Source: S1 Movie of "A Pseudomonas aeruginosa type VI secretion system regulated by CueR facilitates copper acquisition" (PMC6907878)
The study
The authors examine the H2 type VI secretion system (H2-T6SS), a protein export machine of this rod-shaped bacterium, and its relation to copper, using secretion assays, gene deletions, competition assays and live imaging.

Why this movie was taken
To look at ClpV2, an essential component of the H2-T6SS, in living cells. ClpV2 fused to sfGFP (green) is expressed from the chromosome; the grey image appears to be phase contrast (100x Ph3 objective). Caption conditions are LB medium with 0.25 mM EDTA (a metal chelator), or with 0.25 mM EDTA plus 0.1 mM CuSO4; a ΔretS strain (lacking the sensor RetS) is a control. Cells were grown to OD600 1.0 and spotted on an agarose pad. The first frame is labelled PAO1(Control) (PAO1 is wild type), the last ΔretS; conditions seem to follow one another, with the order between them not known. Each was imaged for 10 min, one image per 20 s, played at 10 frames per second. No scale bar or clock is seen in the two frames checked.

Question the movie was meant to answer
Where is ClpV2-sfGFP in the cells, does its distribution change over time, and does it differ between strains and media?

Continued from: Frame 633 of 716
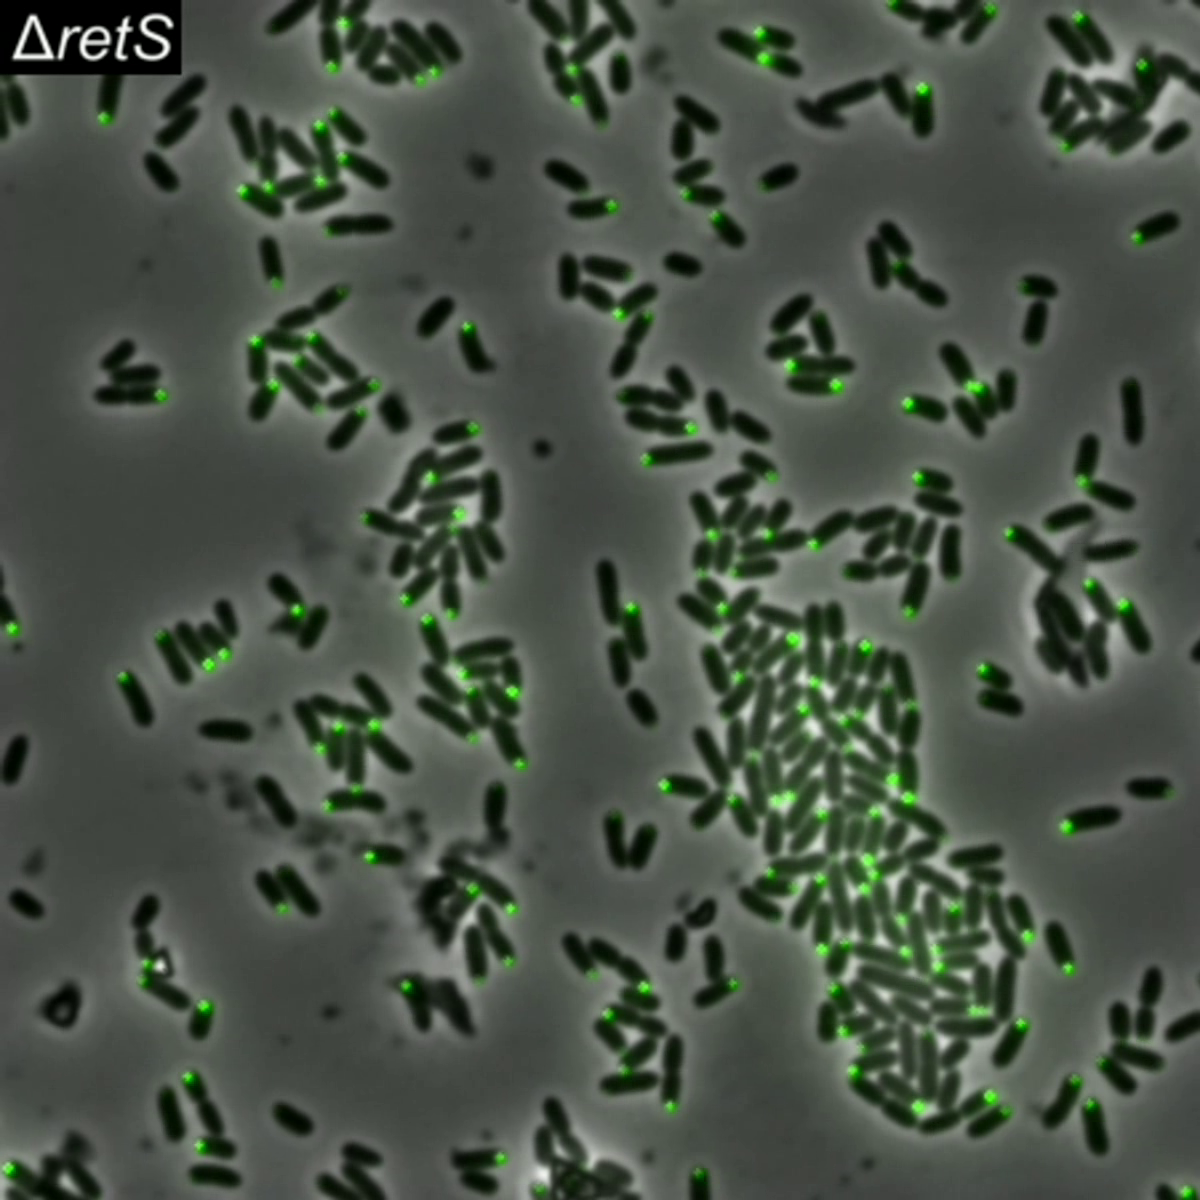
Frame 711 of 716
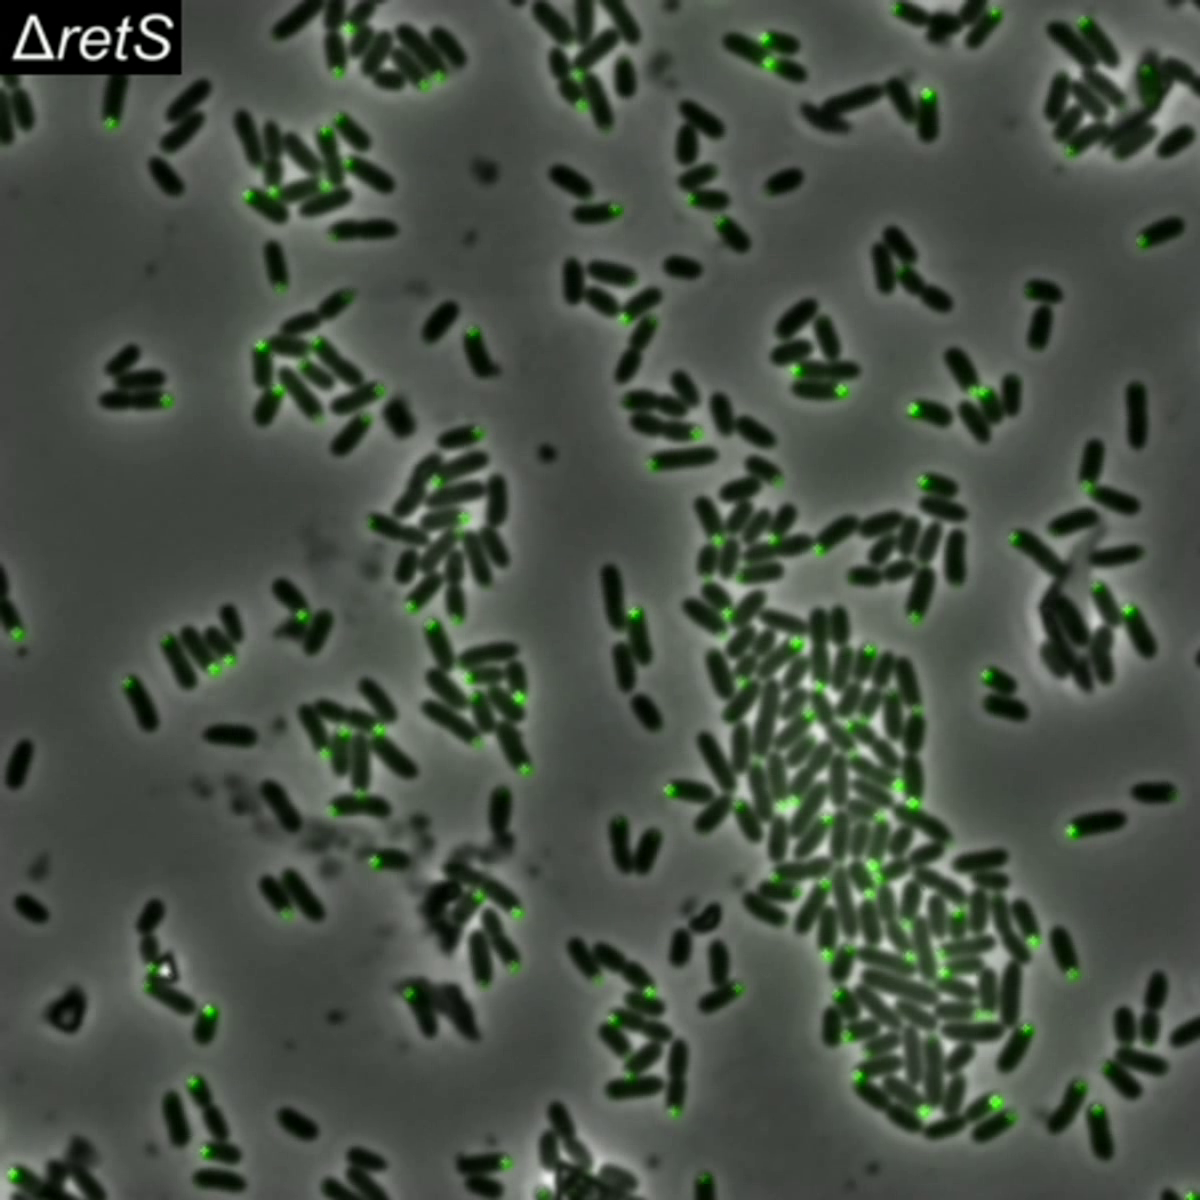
The ΔretS cells keep their ClpV2 at the same poles to nearly the end of this condition, so losing RetS mainly raises how much ClpV2 accumulates rather than how often its foci turn over. Foci in isolated rods and along the raft edge neither change pole nor split. They fade together by about a third overall, and by nearly half where the display was not at its ceiling, as fast as in EDTA, so bleached protein is not visibly being replaced any faster here. No previously dark rod that I can follow gains a clear focus, and rods have lengthened by only about 3% in almost ten minutes.

One crowded clump is an exception: within about 40 s its rods rearrange, and a compact ClpV2-sfGFP spot gives way to broader signal along a rod, while the rod's total fluorescence stays about the same. ClpV2 could have dispersed there without being lost, but a cell tilting or sliding over its neighbour would look similar, so I would not call it firing.

Across these separate populations, then, ClpV2 differs mainly in abundance and in how many cells show foci. Copper limitation and RetS loss probably both raise H2 expression, but fixed foci sampled every 20 s do not demonstrate active secretion.

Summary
The H2-T6SS is a contractile machine. In related systems, ClpV dismantles the spent sheath for reuse, so ClpV2 can report machine assembly or recycling. The movie shows four separate populations, each about 10 min long, with every 20 s image held for six movie frames. PAO1 control rods show no ClpV2-sfGFP foci (frames 1 to about 174). In EDTA, about three quarters of the separable rods hold a focus, usually one at a pole (from frame 181). With copper added, about 15% have a weak one (from 359). In ΔretS, about half the rods have a bright polar focus, over a diffuse signal in the cell bodies (from about 539).

Within each condition, the foci I could follow stay in place and dim together, probably by bleaching. I first read them as sheaths being recycled, but their persistence favours a stable pool. Cells lengthen by only about 1 to 3%, and a few rods pivot or slide. Copper limitation and RetS loss therefore seem to raise ClpV2 accumulation, with RetS known to restrain T6SS expression through Gac/Rsm (PMC11323562).

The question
The movie answers this partly. Location is clear: ClpV2-sfGFP forms compact foci, usually one per positive cell and at one pole (frames 181 and 711). The difference between conditions is also clear: no foci in the control (1), many in EDTA (181), few and weak with copper (359, 533) and many in ΔretS (539, 711). This comparison assumes that every strain carries the fusion and was displayed alike.

Change over time is less certain. Foci persist and fade without visible cycles (181 to 353, 539 to 711), but 20 s sampling could miss firing or molecular exchange. Secretion itself is not shown. Copper's effect could include neutralising part of the EDTA, but in a companion movie the same concentration of zinc leaves most rods with foci, so copper itself is the likelier signal.

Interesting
1. In EDTA, most pinched pairs have a focus at one outer, old pole and a dark partner; a minority have foci in both halves. Old poles may retain ClpV2 and pass it to one daughter. In *Burkholderia thailandensis*, ClpV-5 gathers at poles even without its T6SS (PMC6394029). I am fairly sure of the position and unsure of the cause. Deleting the H2 sheath genes would test whether these foci need the machine, and lineage tracking on nutrient pads would test inheritance.

2. Over 90% of foci are polar in EDTA and ΔretS, but nearly half are not in rods lacking CueR (companion movie), where one focus even moves from end to end. Abundance alone may therefore not set the position; metal state or growth conditions might. My confidence is low. Imaging ΔcueR rods with and without EDTA, with a sheath co-label, would test it.

3. EDTA and ΔretS populations both mix positive and dark rods, so derepression does not give every cell a focus. I am fairly sure of the mixture, but it could reflect uneven expression or uneven assembly. A second H2 promoter reporter in the same cells, plus single-cell measurement of total ClpV2, would distinguish these.

